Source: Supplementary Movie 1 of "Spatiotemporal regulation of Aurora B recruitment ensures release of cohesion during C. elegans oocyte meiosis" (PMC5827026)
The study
The authors study how sister chromatid cohesion is controlled during the meiotic divisions of C. elegans oocytes. They compare wild-type worms with worms carrying mutations in the cohesin subunit REC-8 or in the chromosome axis proteins HTP-1/2, using stained oocytes and live embryos.

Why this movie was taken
It is the wild-type reference for films of mutant embryos. One embryo, released from a dissected adult hermaphrodite, expresses histone H2B::mCherry, which marks chromatin (shown white on grey). Single panel; the embryo lies in the central rectangle and the black surround is empty. Filming covers the interval between metaphase I and the first mitotic division. The methods give z-stacks of 9–12 sections, 1 µm apart, taken every 5 s with a 60x lens; how the stacks were combined for the movie is not stated. No clock is printed, and it is unsure whether all 351 frames are 5 s apart. Scale bar 30 µm.

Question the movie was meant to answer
How does chromatin move, separate and change in number and shape in a normal embryo over this interval, and where does it end up?

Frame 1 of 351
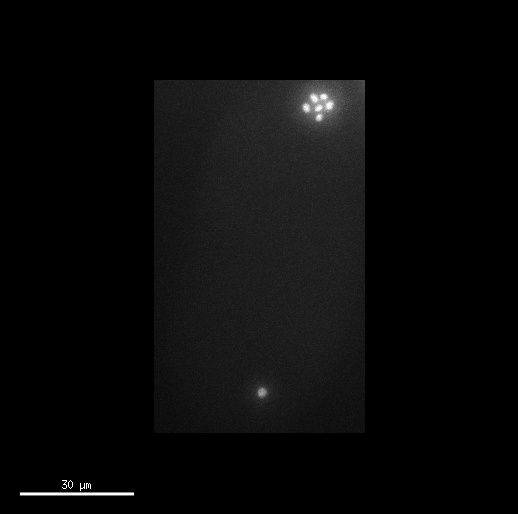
This is a newly fertilised *C. elegans* egg, a single cell holding two separate genomes: the oocyte's, which still has to complete both meiotic divisions, and the sperm's, already haploid. The oocyte carries six bivalents, each a pair of homologues linked by a crossover and by cohesion between sister chromatids. In earlier work, separase removes REC-8 cohesin in two steps: anaphase I releases homologues, while cohesion protected in the HTP-1/2 region keeps sisters together until anaphase II. Each division normally discards one chromosome set into a polar body, leaving a haploid maternal set to join the sperm's for the first mitosis. This wild-type film shows the normal sequence, against which mutants that lose sister cohesion too early can be judged.

The embryo is now at or near metaphase I. H2B::mCherry resolves six compact bodies near one end, five surrounding a central one, the typical arrangement of six bivalents seen roughly along the spindle axis. Their separateness indicates that anaphase I has not visibly begun. The spindle itself is unlabelled, but probably lies close to the cortex. The single compact mass at the opposite end is most likely sperm chromatin, still condensed and, in most embryos, marking the future posterior.

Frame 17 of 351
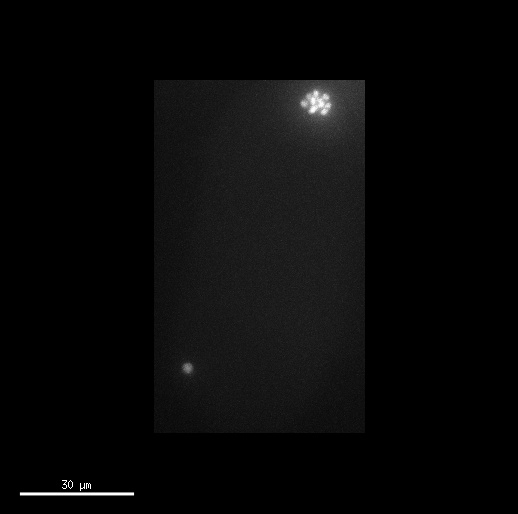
The oocyte is still at metaphase I or just beginning anaphase I, and the chromatin alone cannot separate the two. From frames 2 to 4 each of the six bodies lengthens and becomes two-lobed, and by frame 17 about ten smaller bodies can be distinguished. A bivalent carries its two homologues one behind the other along the spindle, so a slight tilt of this near end-on view would bring the second homologue of each pair into sight; early separation, with separase cutting the cohesin that holds homologues, would look similar. The bodies stay compact and grouped, with no strays and no second set standing clear.

The sperm chromatin stays condensed but travels along the egg's periphery, covering about 20 µm by the scale bar, roughly a quarter of the egg's length, and slowing toward the end, while the oocyte chromosomes barely shift. Cytoplasmic streaming, which needs microtubules and kinesin-1 and can carry sperm DNA long distances during meiosis (PMC11288632), could move it, with the meiotic spindle held at the cortex. The sperm's exact place is therefore not yet a fixed marker of the posterior. The egg is about 84 µm long by the bar, against about 56 µm measured elsewhere (PMC13712525), so distances and speeds read from the bar are probably about 1.5 times too large.

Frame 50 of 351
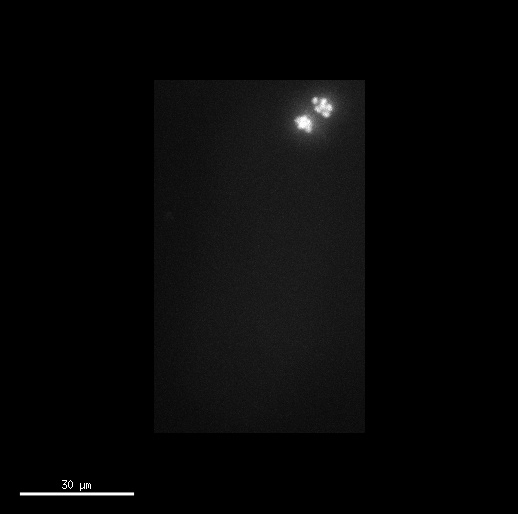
The oocyte now segregates its homologues into two distinct sets, the reductional step of meiosis. Through frame 35 two groups overlap, still seen partly end-on; at frame 36 the view turns abruptly and two parallel plates stand about 3.7 µm apart by the scale bar, so separation had probably begun while it was hidden along the line of sight. The gap hardly changes until frame 39, then widens to about 6.4 µm by frame 50, roughly 0.05 µm/s if frames are 5 s apart and the bar is right. No chromatin lags between the sets. In other work on these oocytes, a microtubule array that lengthens between the separated homologues pushes them apart during anaphase B (PMC10775986), and that probably happens here.

The outer set, presumably bound for the first polar body, spreads into about six bodies, one slightly apart, consistent with sister pairs still joined. The inner set, which should stay in the egg, moves inward and remains too compact to count. Membrane is unlabelled, so polar body extrusion cannot be confirmed.

The sperm chromatin fades by frame 23, probably leaving the imaged depth rather than decondensing.

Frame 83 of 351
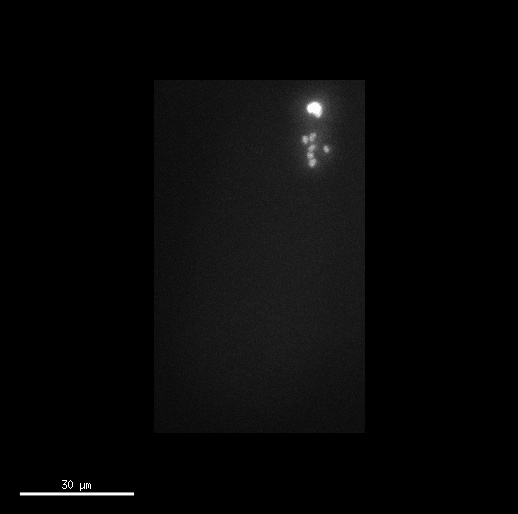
The oocyte finishes anaphase I and prepares for meiosis II, carrying over six separate chromosomes. The two sets reach about 9.5 µm apart by frame 67, then stop separating. The axis between them also turns as both sets come to look like plates seen edge-on, so part of the earlier apparent elongation may be a tilting spindle or a rolling embryo.

Their fates then diverge. Between frames 72 and 77 the inner set abruptly loosens, and by frame 83 it forms six discrete bodies scattered over about 8 µm, several faintly two-lobed. Six rather than twelve fits sister pairs still held by protected REC-8 cohesin. The anaphase I spindle has probably disassembled, leaving the chromosomes loosely held until a new acentrosomal spindle gathers them. They stay condensed, consistent with meiosis having no interphase between its divisions.

The outer set collapses into one bright mass, most likely first polar body chromatin, though extrusion itself is unseen.

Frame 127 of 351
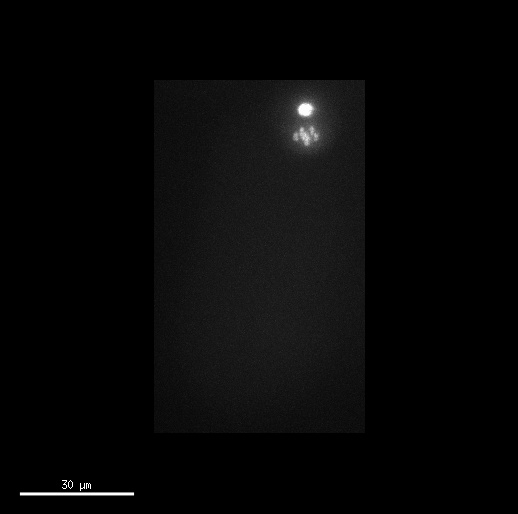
The oocyte assembles its second meiotic chromosome array and by frame 112 has reached, or nearly reached, metaphase II. The six scattered chromosomes gather by about frame 98 into a cluster 5–6 µm across, and by frames 105–112 form five around one, the rosette of metaphase I remade with sister pairs instead of bivalents. A new acentrosomal spindle probably does this, as unlabelled microtubules and chromosome-associated motors draw the chromosomes together. The count stays at six with no strays, as expected if protected REC-8 cohesion still holds sisters.

From frame 120 the bodies look longer and two-lobed, many lobes lying roughly along the line to the first polar body, and the set's distance from that body falls from about 9 to 7 µm by frame 127. A spindle turning or moving toward the cortex would explain both, though embryo rolling could contribute. Sisters may be starting to part, but no two sets have formed, so anaphase II is not established.

The first polar body chromatin rounds up and stays a single mass.

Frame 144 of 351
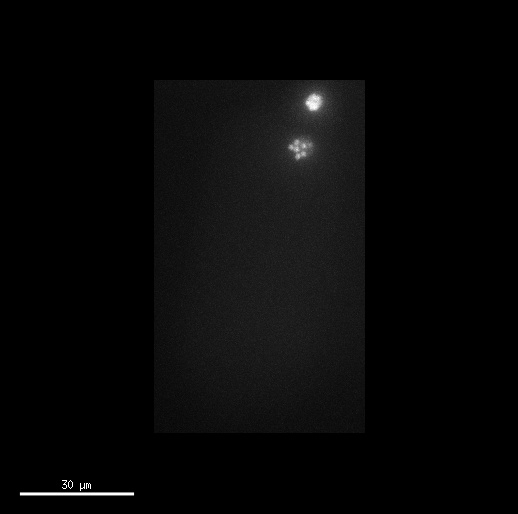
The meiosis II chromosomes probably stand at the brink of anaphase II, but the spindle is now seen almost end-on, so its length is hidden. The two-lobed bodies persist through frame 133, then shorten into a clear six-body rosette, five around one, by frame 138. If the lobes were sisters, they have come to lie over one another as the spindle turned, whether still joined by REC-8 or just separating. By frames 141–144 the set shows about seven or eight bodies, the extras faint and blurred on one side. These could be a sister set emerging beneath the first as separase cleaves the remaining cohesin, but a tilted metaphase plate would look similar.

The distance to the first polar body chromatin grows from about 7 to 12.5 µm, mostly after frame 135, as both shift. Rolling of the embryo, or spindle movement, could cause this; the reversal weakens my earlier suggestion of movement toward the cortex. The polar body chromatin also dims and looks clumped, perhaps individual chromosomes packed together.

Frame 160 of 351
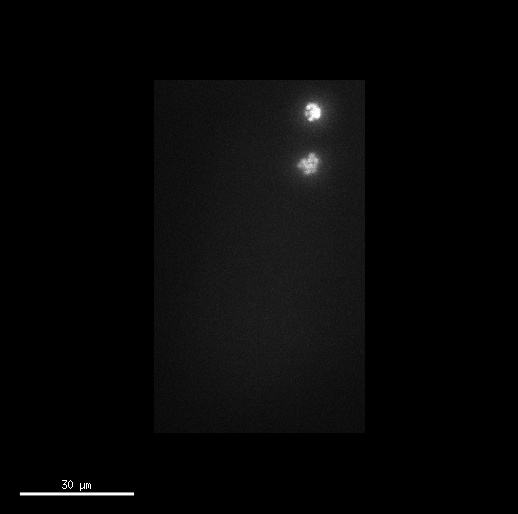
The oocyte has probably begun anaphase II, with separase cutting the last REC-8 cohesin so that sister chromatids part, though the near end-on view hides their separation. From frames 144 to 157 five or six sharp bodies stay crowded together while a fainter, blurred patch persists on the side toward the first polar body. Its persistence makes a second sister set at another depth more likely than before, though a tilted metaphase II plate still fits. At frame 158 the cluster abruptly looks fuller and denser, with perhaps nine or ten bodies crowded together and no strays by frame 160. In that same step the cluster and the first polar body jump together by nearly 2 µm, so the whole egg moved and probably brought more of the set into the imaged depth; chromatin cannot gain histone this fast.

The distance from the set to the first polar body chromatin only fluctuates, between about 12 and 14 µm, showing no steady segregation along that line. The polar body chromatin opens into clumps with dark gaps, supporting packed individual chromosomes rather than a fused mass; this alone does not indicate a second division there.

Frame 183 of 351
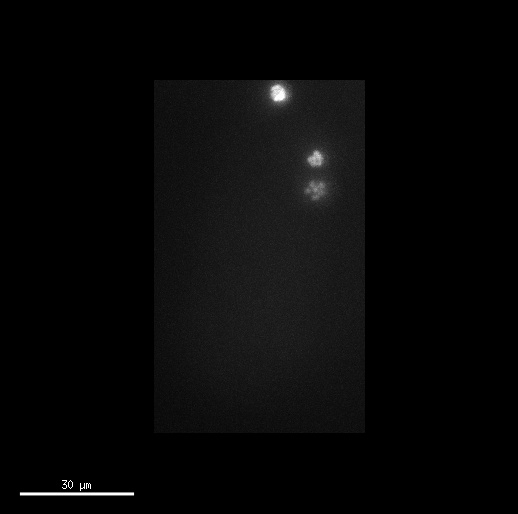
The oocyte is now clearly in anaphase II, parting sister chromatids into two sets. This confirms the anaphase suspected at frame 160, where the crowded bodies were probably two overlapping sister sets. The sets are about 3.3 µm apart by frame 164, 5 µm by frame 168 and 8.3 µm by frame 183. After frame 168 this is about 0.045 µm/s if frames are 5 s apart, close to the anaphase I rate; the faster start may include spindle tilt. Each set shows roughly five or six bodies with no laggards, as expected if separase has removed the last REC-8 from all six sister pairs. Microtubules between the sets probably push them apart, as in anaphase I.

From about frame 175 the sets diverge: the outer one, probably bound for the second polar body, tightens to about 4 µm, while the inner, presumably maternal, set spreads to nearly 6 µm and dims. Loosening, depth or both could explain the dimming.

The first polar body chromatin shifts about 8 µm between frames 171 and 175 while the sets barely move, supporting its physical separation from the oocyte.

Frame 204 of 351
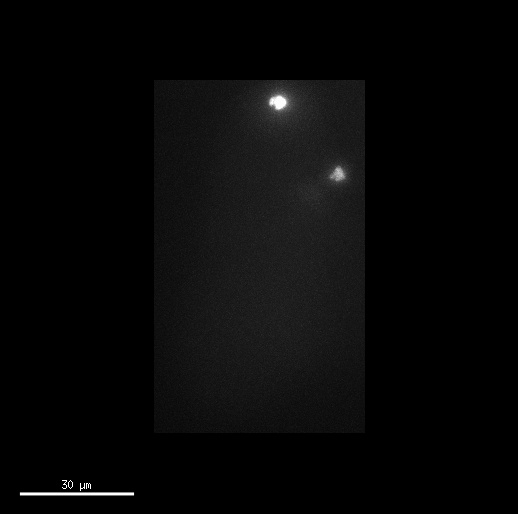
The oocyte has finished anaphase II and is probably turning its retained maternal set into a pronucleus. The sets stop separating, closing slightly from about 8 to 7 µm by frames 190–195. Over the same frames the inner set loses its separate bodies and becomes a smooth, round, evenly dim disc about 7.5 µm wide. Decondensation inside a re-forming nuclear envelope, known to follow falling CDK1 activity at meiotic exit, would produce this, and histone spread through a larger volume would look fainter. This favours loosening in my earlier note, but defocus also smooths and enlarges, and the near-disappearance by frame 204 probably means that the nucleus is leaving the imaged depth.

The outer set stays compact, bright and lobed at about 4 µm, as expected for second polar body chromatin. Between frames 199 and 204 it shifts about 5 µm to one side while the first polar body chromatin jumps about as far the other way, mostly in a single step, and the inner set moves little. Opposite shifts rule out simple drift; a turn of the egg, with the two polar bodies at different depths near its surface, fits best. The first polar body chromatin remains condensed.

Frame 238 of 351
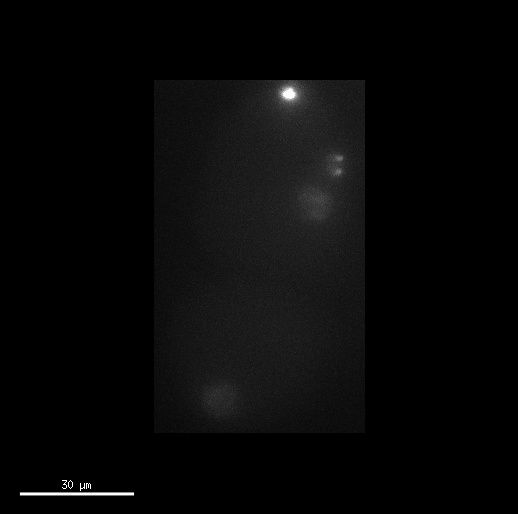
The zygote has left meiosis, now carries two pronuclei, one per parental genome, and has begun to constrict its middle. The cytoplasm, visible by its faint background signal, narrows from about frame 214 at a site slightly more than halfway from the polar body end, and by frames 230–238 a shallow notch and a dimmer band separate two rounded halves. This is most likely the pseudocleavage furrow, which in other work forms where the myosin-rich anterior cortex meets the myosin-poor posterior cortex (PMC9799973), so it suggests that the egg is polarising; myosin itself is unlabelled.

The maternal nucleus is visible again by frame 210 as a dim disc larger than before, about 9 µm wide by the bar, supporting decondensation inside a re-formed envelope. By frame 238 denser patches show within it, partly because focus improves. A similar disc appears at the opposite end by frame 215 and is clear by frame 221, most likely sperm chromatin that decondensed while out of view, probably as falling CDK1 activity released both genomes together. Its position supports that end as the future posterior. Neither pronucleus moves much, so migration has not visibly begun.

The second polar body chromatin opens from a compact mass into a V of two rods, then two clumps; loosening or turning fits better than division.

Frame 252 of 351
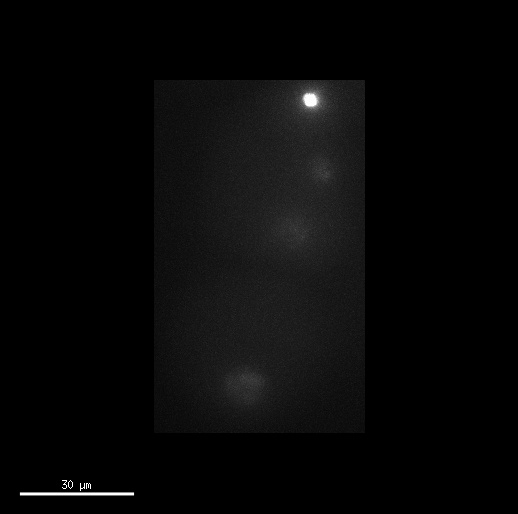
The zygote has begun bringing its two parental genomes together, as both pronuclei move toward the interior while the pseudocleavage furrow holds near its deepest. The gap between the pronuclei narrows only slightly through frame 245, then faster, losing about a quarter of its length by frame 252. The maternal nucleus also pulls away from the second polar body chromatin, to about 1.5 times the starting distance, so embryo rolling alone does not explain its movement. The sperm pronucleus drifts sideways first and turns inward after frame 247. In other work, dynein draws the maternal nucleus along microtubules from the sperm centrosomes, while those asters move the paternal nucleus inward; that probably happens here, unlabelled. The constriction lies between the two nuclei, so the maternal one has yet to pass it.

The sperm pronucleus shows uneven patches by frames 250–252, possibly early chromatin condensation for mitosis, though focus could contribute. The maternal one grows fainter, more likely from depth than histone loss.

The second polar body's two clumps fade into a dim haze, through defocus or decondensation. The first polar body chromatin shifts sideways but stays compact and bright.

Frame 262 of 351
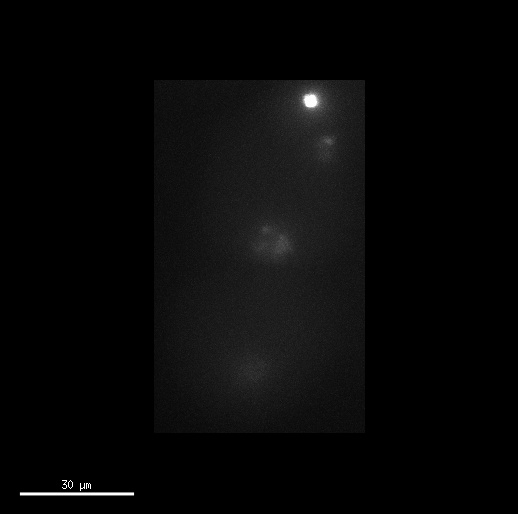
The zygote continues to bring its pronuclei together and has probably begun mitotic prophase. The gap between them shrinks by about a fifth, fastest near the end. The sperm pronucleus moves steadily inward, while the maternal one drifts sideways before turning toward it around frame 259, and it nears the pseudocleavage furrow, which still pinches the egg. Its distance from the second polar body chromatin grows about 1.7-fold.

By frames 259–262 the maternal pronucleus holds separate chromatin patches around darker interior, and the sperm pronucleus shows similar clumps at frames 254–255 before blurring away. Patches in both nuclei strengthen the case for chromosome condensation, which in other work begins during pronuclear migration, although sharper focus helps reveal it. The maternal nucleus's reappearance confirms that its earlier fading was mostly depth.

The second polar body chromatin travels toward the nearby end, mainly after frame 257, while the first stays put. Anterior-directed cortical flow, the same actomyosin contraction that probably maintains the furrow, could carry it, though rolling could too. A bright clump reappears within it, favouring defocus over decondensation for its earlier haze.

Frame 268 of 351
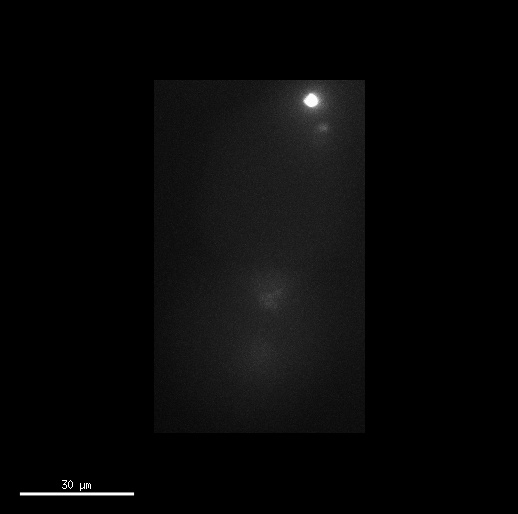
The maternal pronucleus now makes its fast run toward the sperm pronucleus. The gap between them falls by more than half in six frames, and the maternal nucleus covers roughly three times the distance of its partner, moving faster toward the end. Around frames 264–266 it passes through the pseudocleavage furrow into the sperm's half, and the furrow grows shallower over the same frames. This asymmetry fits dynein hauling the nucleus along microtubules of the sperm asters, with a stronger pull as it enters the denser aster, though neither is labelled. The sperm pronucleus creeps inward, so they are converging in its half of the egg, as expected if that half is posterior. They have not yet met.

The maternal pronucleus keeps uneven chromatin patches but dims and blurs, most likely by sinking out of focus, so progress in condensation cannot be judged.

The second polar body chromatin moves the opposite way, closing about a third of its distance to the stationary first polar body. Opposed movements argue against whole-embryo drift; anterior cortical flow remains plausible. Only one small clump stays distinct.

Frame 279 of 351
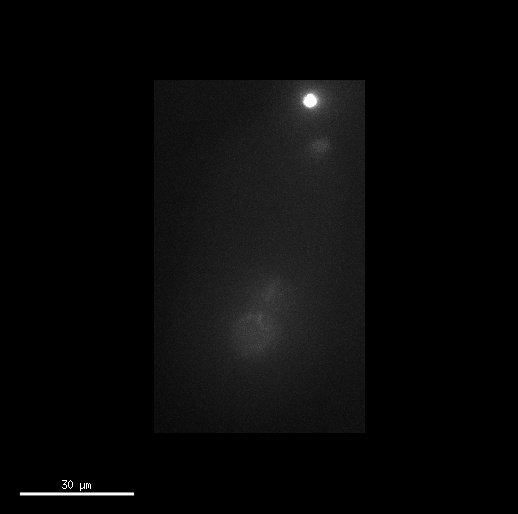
The two parental genomes have met, and the pronuclei now travel as a pair. The gap between their centres closes by about a third until frame 272, then stays nearly constant with their edges abutting, which suggests contact, although envelopes are unlabelled and depth separation could hide a gap. The maternal nucleus then reverses: both move together back toward the egg's middle by roughly one pronuclear radius. This fits centration, in which dynein pulls on sperm-aster microtubules, known from other work to carry the joined pronuclei and centrosomes toward the centre.

The pseudocleavage furrow disappears as they meet: only a trace remains at frame 272, and by frame 276 the egg's outline is smooth again. The constriction was therefore transient, with no cell division.

Each nucleus remains distinct. The sperm pronucleus sharpens into a round disc containing brighter threads or patches, consistent with condensing chromatin inside a still intact envelope. The maternal one is too blurred to judge.

The second polar body chromatin also reverses, ending about 1.5 times farther from the stationary first polar body. The reversal coincides with the loss of the furrow, so a relaxing cortex is a likely cause; rolling could contribute.

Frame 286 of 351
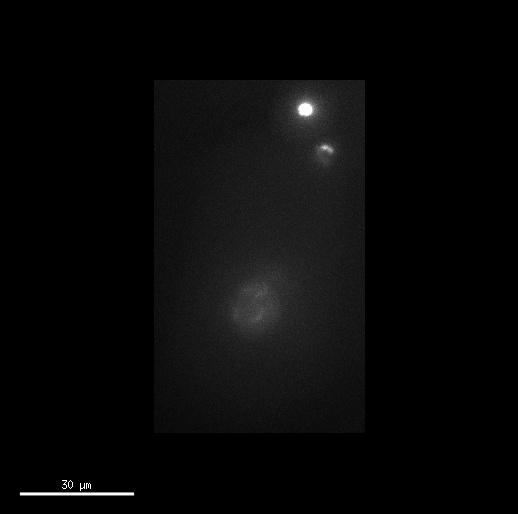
The zygote keeps carrying its paired pronuclei toward the egg's middle while mitotic prophase probably advances. From frame 280 the sperm pronucleus moves about half its own diameter inward while the first polar body chromatin shifts modestly the opposite way, so whole-embryo drift cannot explain it. This fits continued dynein-driven centration.

The maternal nucleus shrinks to a small patch by frame 283 and a faint haze by frame 286, most likely sinking out of focus. The pair may be rotating, as known during centration, but unlabelled centrosomes leave that open. The sperm pronucleus keeps its round outline while short strands and patches, several near its edge, become clearer. This suggests chromosomes condensing within an intact envelope, though sharper focus helps.

The second polar body chromatin returns as a bright crescent beside a dim rounded body, perhaps uncondensed chromatin or free histone. This confirms that defocus caused much of its earlier haze. Both polar bodies move without much change in their spacing, so the first is not firmly fixed, as I suggested.

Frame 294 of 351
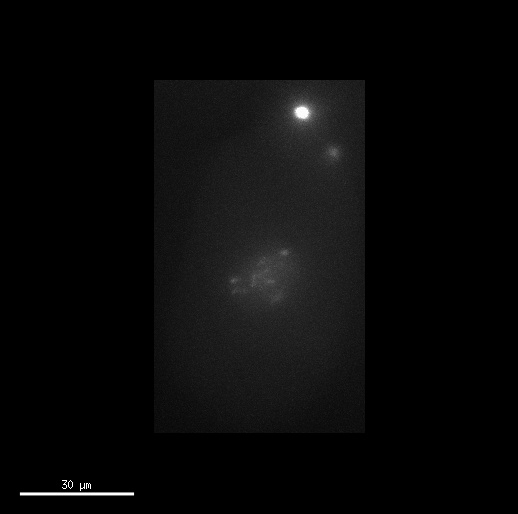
The zygote has condensed its chromosomes for the first mitosis and is probably at nuclear envelope breakdown, entering prometaphase. Through frame 293 the sperm pronucleus stays a hazy round disc while the strands inside sharpen into short rods and dots, consistent with condensin compacting chromatin within a confined nucleus. By frame 294 the round outline is gone, and many small bodies lie scattered over about 1.25 times its former width. Envelope breakdown would release unbound histone into the cytoplasm and let the chromosomes spread. The wider scatter may also include maternal chromosomes, but the genomes cannot be told apart. Because the second polar body chromatin blurs in the same frame, a focus shift contributes, so the timing of breakdown is uncertain.

The sperm pronucleus drifts inward by about a third of its diameter before this change, fitting continued centration. By frame 293 the second polar body chromatin outlines a ring around a darker interior, possibly chromatin lining a small nucleus, which supports partial decondensation there. The first stays compact.

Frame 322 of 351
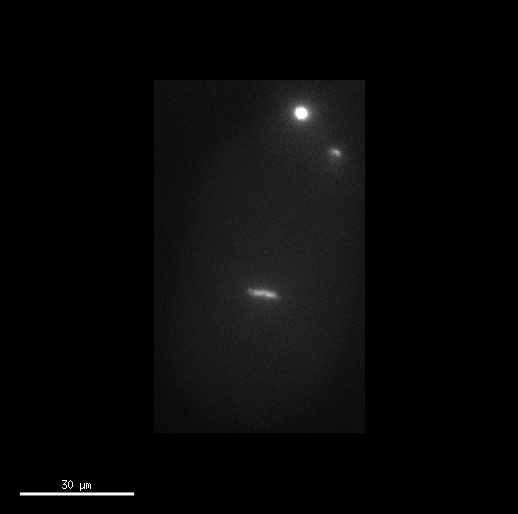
The zygote has gathered its chromosomes onto the first mitotic spindle and reached metaphase. Scattered rods form loose groups by frame 299, possibly the two parental sets, then draw together into a ragged band by frame 308, with one body lagging on the future posterior side. By frame 313 no straggler is visible, and a single tight plate remains. This supports envelope breakdown around frame 294. Microtubules from the sperm-derived centrosomes, binding along the length of these holocentric chromosomes, probably align them. No second nucleus is visible, so both genomes are probably in the plate.

The plate lies roughly across the egg's long axis, implying a spindle along the anterior-posterior axis. From frames 308 to 322 it moves about 5 µm by the scale bar away from the nearly stationary first polar body. In other work, stronger GPR-1/2-, LIN-5- and dynein-dependent cortical pulling displaces this spindle posteriorly; that fits here and supports the sperm end as posterior. The plate stays single, so sister separation is not yet visible.

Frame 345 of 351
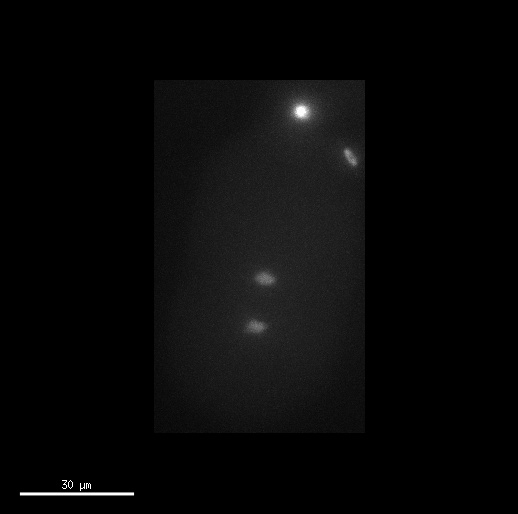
The zygote enters anaphase of its first mitosis, parting replicated sister chromatids into two sets. The single plate splits at frame 325 and forms two parallel plates by frame 326, with no laggards or bridges visible, as expected if separase has opened mitotic cohesin. The sets are about 3.3 µm apart by frame 326, 7 µm by frame 330 and 13 µm now, initially several times faster than in meiosis. In other work, cortical dynein pulling the centrosomes apart drives most of this separation; that probably happens here.

Motion is lopsided. Through frame 333 the posterior set moves while the anterior one barely shifts, consistent with stronger posterior pulling; then the anterior set advances while the posterior nearly stops. From frame 337 both become shorter and thicker, probably clustering toward telophase, though decondensation is not established. By frames 343–345 one side of the egg flattens very slightly near the level of the anterior set, possibly the first sign of cytokinesis.

The second polar body chromatin forms a clear ring, then a narrow oval by frame 341, strengthening the case for a small nucleus with peripheral chromatin, later flattened or turned edge-on.

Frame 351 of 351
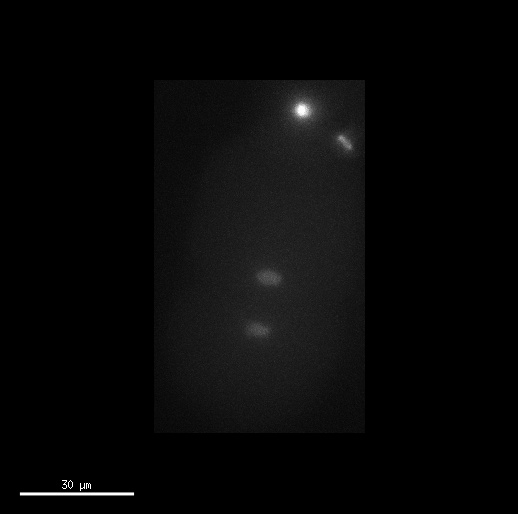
The zygote ends the film in late anaphase or early telophase of its first mitosis, with cytokinesis starting and its chromatin probably beginning to decondense. From about frame 345 the egg's edge dents inward beside the separating sets, and by frames 347–349 a shallow notch is clear on one flank, the other lying outside the imaged area. Its site, slightly more than halfway from the polar body end, matches the usual cleavage position of about 57% of egg length (PMC13712525). Unlike the earlier furrow it forms beside an anaphase spindle, which suggests the true cleavage furrow, but the film stops before it deepens.

The two sister sets still separate, but only from about 13 to 14 µm, far slower than in early anaphase, so spindle elongation is nearly finished. Both sets steadily dim and become smoother, and the anterior one clearly widens. Histone spreading through a larger volume as CDK1 activity falls and envelopes re-form would explain this, although defocus could contribute. No chromatin trails between the sets.

The second polar body chromatin moves steadily along the periphery, reducing its distance from the nearly stationary first by about a fifth, probably carried by cortical movements of cytokinesis or by rolling.

The oocyte's chromatin has thus been reduced in two divisions without visible lagging, leaving two masses at the anterior end, while the retained maternal set has probably joined the sperm's in the two mitotic sets.

